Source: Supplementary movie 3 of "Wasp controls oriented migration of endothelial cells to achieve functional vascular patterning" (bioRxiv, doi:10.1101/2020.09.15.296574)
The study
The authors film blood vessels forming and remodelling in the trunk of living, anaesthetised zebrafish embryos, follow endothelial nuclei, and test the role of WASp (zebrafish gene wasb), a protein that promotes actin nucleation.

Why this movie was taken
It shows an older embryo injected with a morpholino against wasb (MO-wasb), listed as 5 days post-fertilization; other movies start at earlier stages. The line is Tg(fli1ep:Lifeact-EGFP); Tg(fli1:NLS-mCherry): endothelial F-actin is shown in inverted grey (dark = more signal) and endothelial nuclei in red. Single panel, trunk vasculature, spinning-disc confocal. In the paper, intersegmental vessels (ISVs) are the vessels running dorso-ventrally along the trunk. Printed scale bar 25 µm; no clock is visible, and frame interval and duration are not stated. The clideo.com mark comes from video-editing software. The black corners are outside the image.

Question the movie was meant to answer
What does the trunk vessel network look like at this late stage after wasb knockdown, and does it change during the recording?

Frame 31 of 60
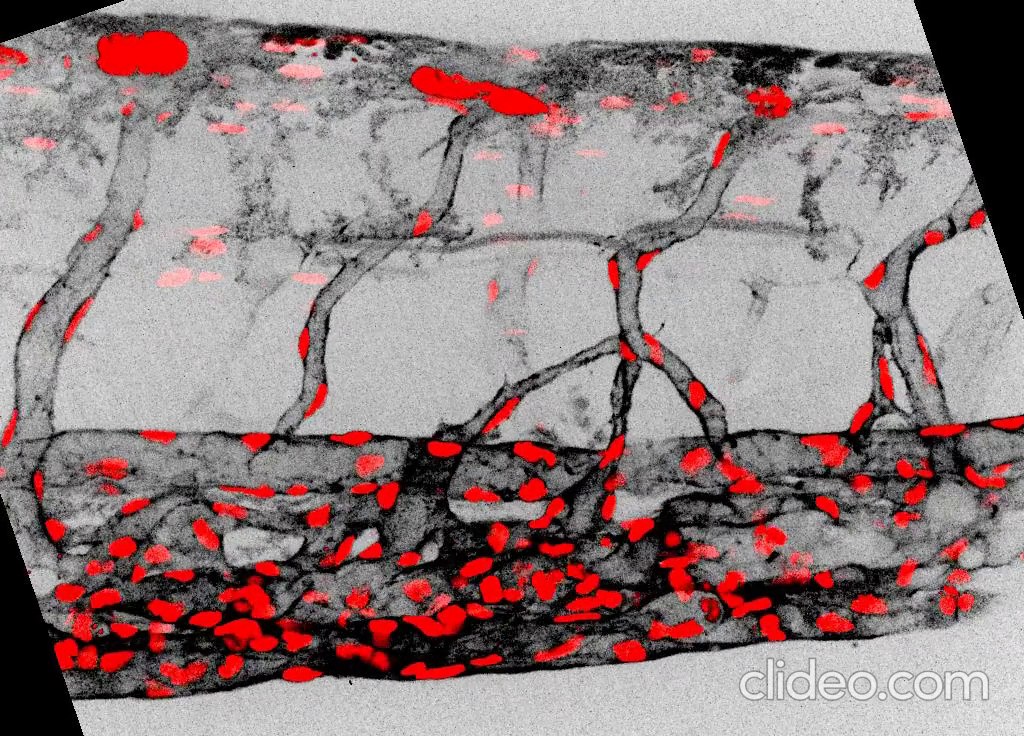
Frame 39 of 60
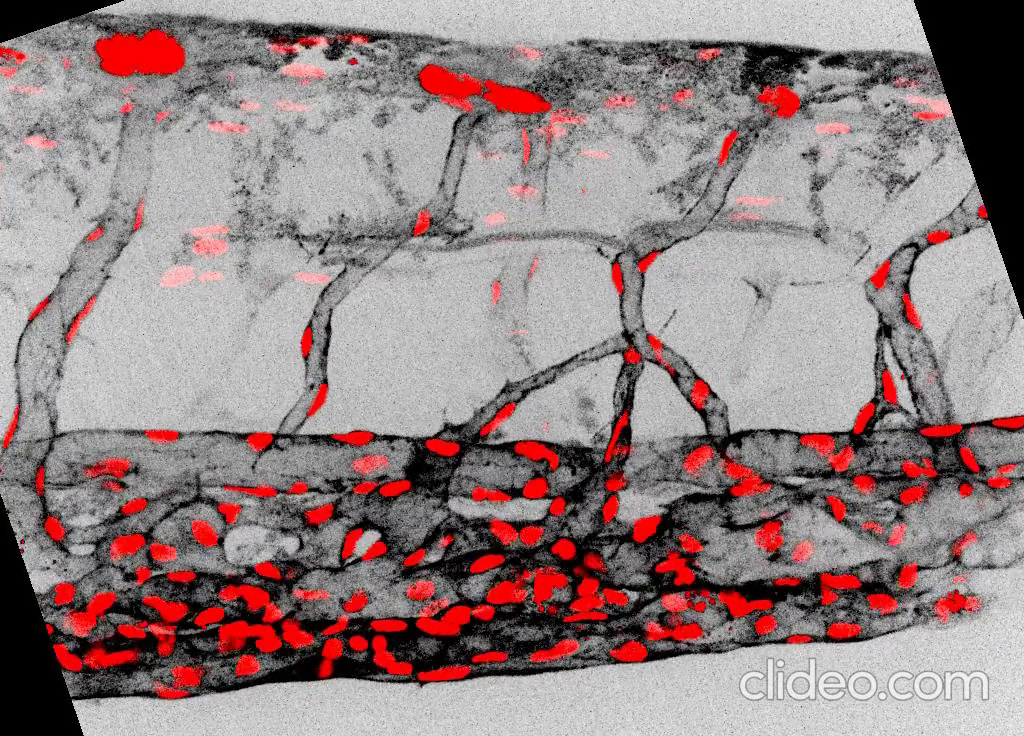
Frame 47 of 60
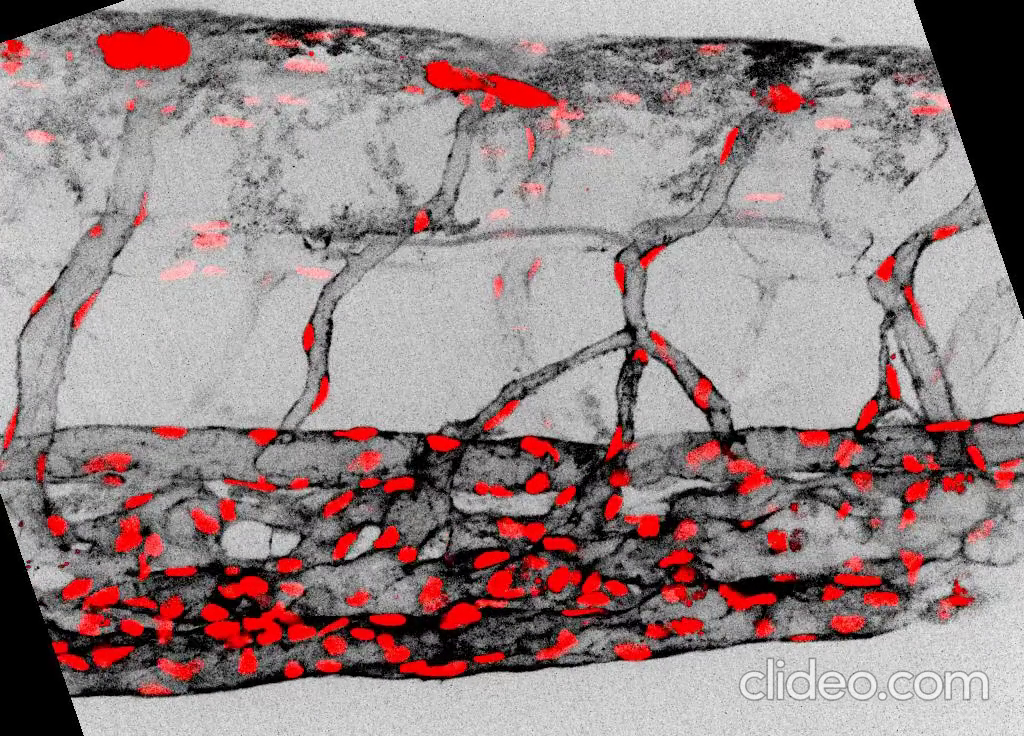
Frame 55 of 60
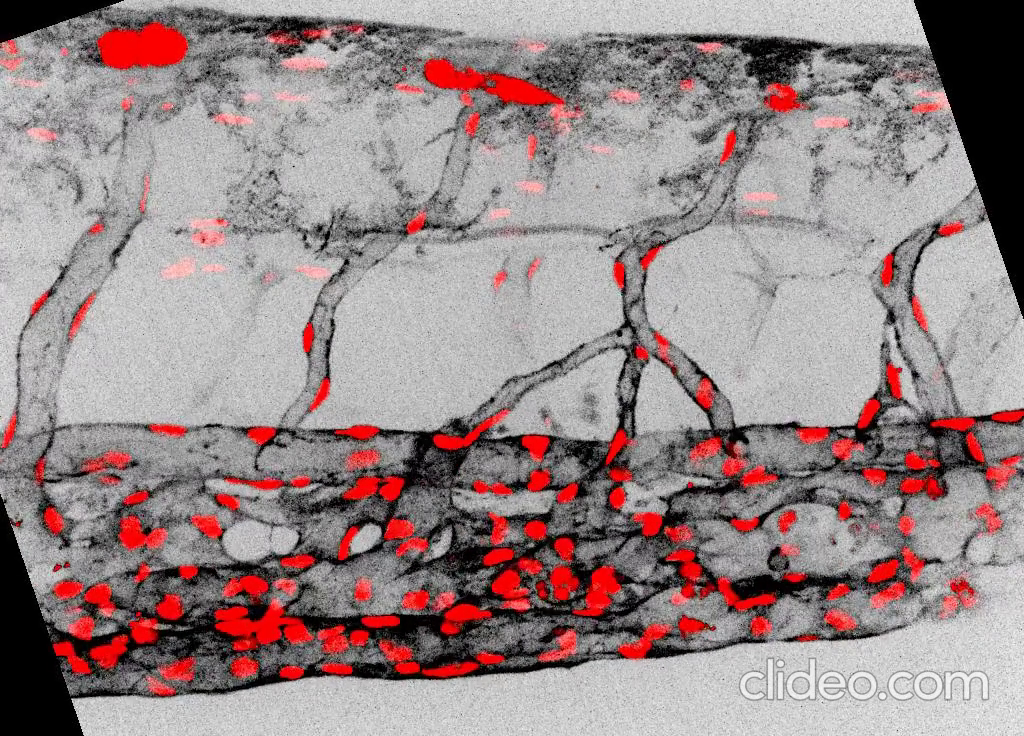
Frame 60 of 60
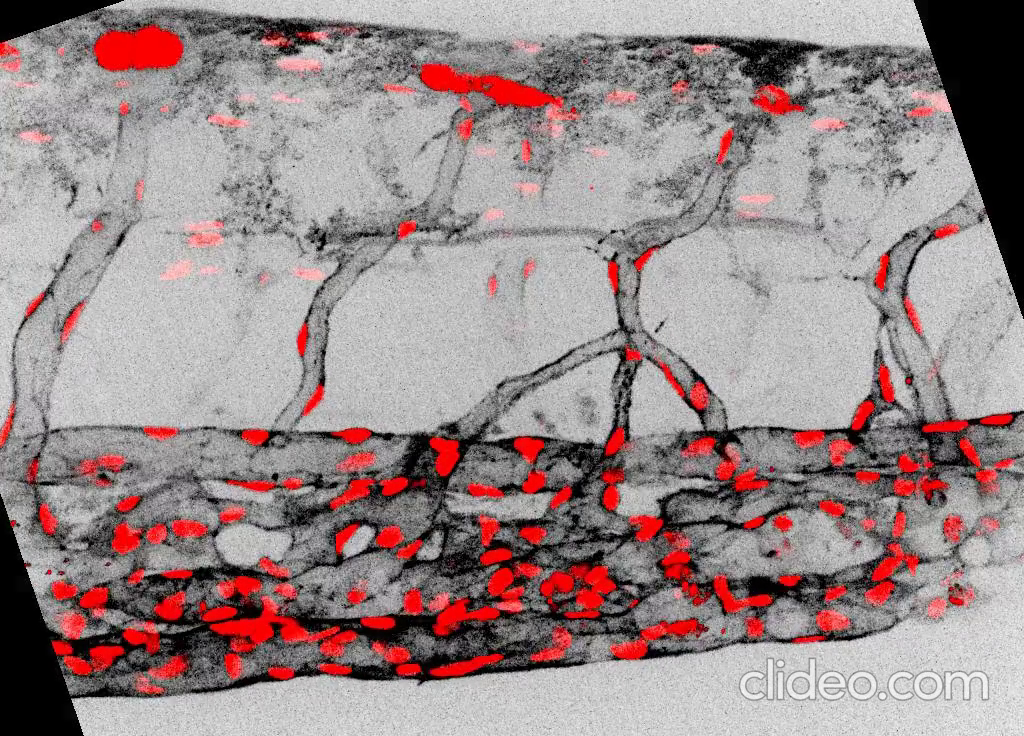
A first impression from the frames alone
A surplus limb seems to prune from its upper end while its nucleus stays on the aortic stump. The fork opens dorsally by frame 31. The upper part of the limb then thins from about 5 µm to about 2 µm by frame 39 and is only a barely detectable thread at frame 60. The limb's one nucleus stays near the aorta throughout. In usual resolution to a venous ISV, endothelial cells move dorsally out of the aortic root. Here the limb narrows before its cell leaves, and the break seems to form at the junction with the other limb. This also shows that one limb can nearly disconnect after wasb morpholino. Inference: the lumen collapses first and the cell would later be absorbed into the aorta, perhaps a WASp-independent or WASp-depleted mode of pruning.

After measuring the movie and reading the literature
Extra vessel root thins and nearly breaks off
In one fish embryo with a cell-skeleton gene knocked down, one of two roots of a trunk vessel shrinks to a faint thread at its upper end while its nuclei stay on the aortic side, a form of vessel pruning already described in other zebrafish.

What the case lacks comes first. There is no stage-matched control, junction marker, flow tracer or clock, and the event is seen in 1 of 2 multi-rooted vessels in one embryo. Cause and the effect of WASp loss are therefore untested.

A trunk vessel at the right edge of this wasb morphant has two roots. One stands on the aortic roof; the other meets a dark column crossing the aorta toward the vein. I infer that the first is arterial and the second venous.

The first limb thins from its upper end. It starts about 18 px wide. At 22 px above its nucleus it reaches 10 px in frames 35-38 and 7 px at the end; at 30 px it reaches 5 px, while beside the nucleus it barely narrows. The course is uneven, with brief partial recoveries. The weakest point drops to contrast 0.10-0.19 in all of frames 55-60, but blank background stays at or below 0.08, so a strand or haze remains and full detachment is not shown. All 5 control positions on the central fork keep their width, although 4 of 5 lose signal, up to 36%. Width is thus better evidence than darkness.

The cells differ from the first account. Two nuclei remain on the aortic side. The one in the limb climbs from 29 to 42 px above the root nucleus by frames 26-29, drops to 30 px by frames 33-34 as the fork opens, and ends where it began. A nucleus above the limb moves dorsally before the fork opens. It may be a cell that left upward, but without cell outlines that is a guess.

Nothing here needs a new mechanism. Lenard and colleagues described collapse before cell departure, and a funnel-shaped last cell on the aorta whose upper link resolves before the aorta absorbs it; other cells leave upward. Geudens and colleagues reported thin connections and lumen collapse, sometimes followed by reconnection. What is left is one late example after wasb knockdown, with a nucleus that climbs and steps back.

The paper cites this movie for three-way connections that persist to five days, and its schematic draws a multi-rooted vessel as the morphant end state. Here one fork persists and one is close to resolving. Whether that is delay, and whether WASp matters, would need timed control and mutant movies with junctions and blood flow labelled.

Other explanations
1. A pruning mode caused by WASp depletion, about 0.07. Seen: one limb in one morphant. Against: same geometry published in fish not depleted of WASp. Untested: stage-matched control.
2. Reversible collapse that would re-open later, about 0.13. For: Geudens et al. list collapse and reconnection; signal partly recovers in frames 55-57. Against: the thread's weakest point stays at 0.10-0.19 in frames 55-60.
3. Focus loss or bleaching, about 0.03. For: controls lose up to 36% of signal. Against: 5 of 5 control positions keep their width and B keeps its area.
4. The limb is an accessory branch, not the aortic root. For: a thin arch also links its base to the other limb's base. This could hold alongside pruning and changes the limb's name, so it has no separate share; about 0.02 remains for anything else.

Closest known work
NEAREST: PMC4401649 (Lenard 2015, passages opened). Same: narrowing, collapse before cell departure (type I), and in a segmental artery a funnel cell anchored on the aorta whose ISV link resolves before it is absorbed into the aorta. S5 Fig also shows the opposite, cells leaving the aorta upward. Differs: 36-51 hpf, not wasb-depleted, and the filmed funnel cell was type II (lumen maintained).
PMC6737902 (Geudens 2019, passages opened): three-way connections resolve by regression of the aortic link; thin membrane connection, lumen collapse and reconnection, detachment; dorsal movement of cells. Earlier, not wasb.
PMC3795766 (Kochhan 2013, passages opened): Y-shaped eye vessel prunes at the junction after one cell retracts.
PMC6294260 (Weijts 2018, passages opened): venous flow drives upstream migration in ISVs; no aortic stump in what I read.
PMC8918813 (published version, passages opened): persistence claim only.
PMC4401640 (Franco 2015, not opened; abstract): regression by polarised migration.
LEFT AS NEW: one late example in a wasb morphant, and the climb and back-step of B while the fork opens.

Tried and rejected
Focus loss, bleaching and drift as main causes. The single, stationary nucleus. A new pruning mode, after reading Lenard 2015. A check control lines on the plexus were discarded and redone in a check. The automated track of the other limb's nucleus jumped to B after frame 33, so a check positions were used. Absolute sizes are uncertain: by the printed bar nuclei are about 5 um long, and by eye the movie 1 bar gives ISV spacing near 51 um against about 78 um in Fig. 1A, apparently the same embryo.

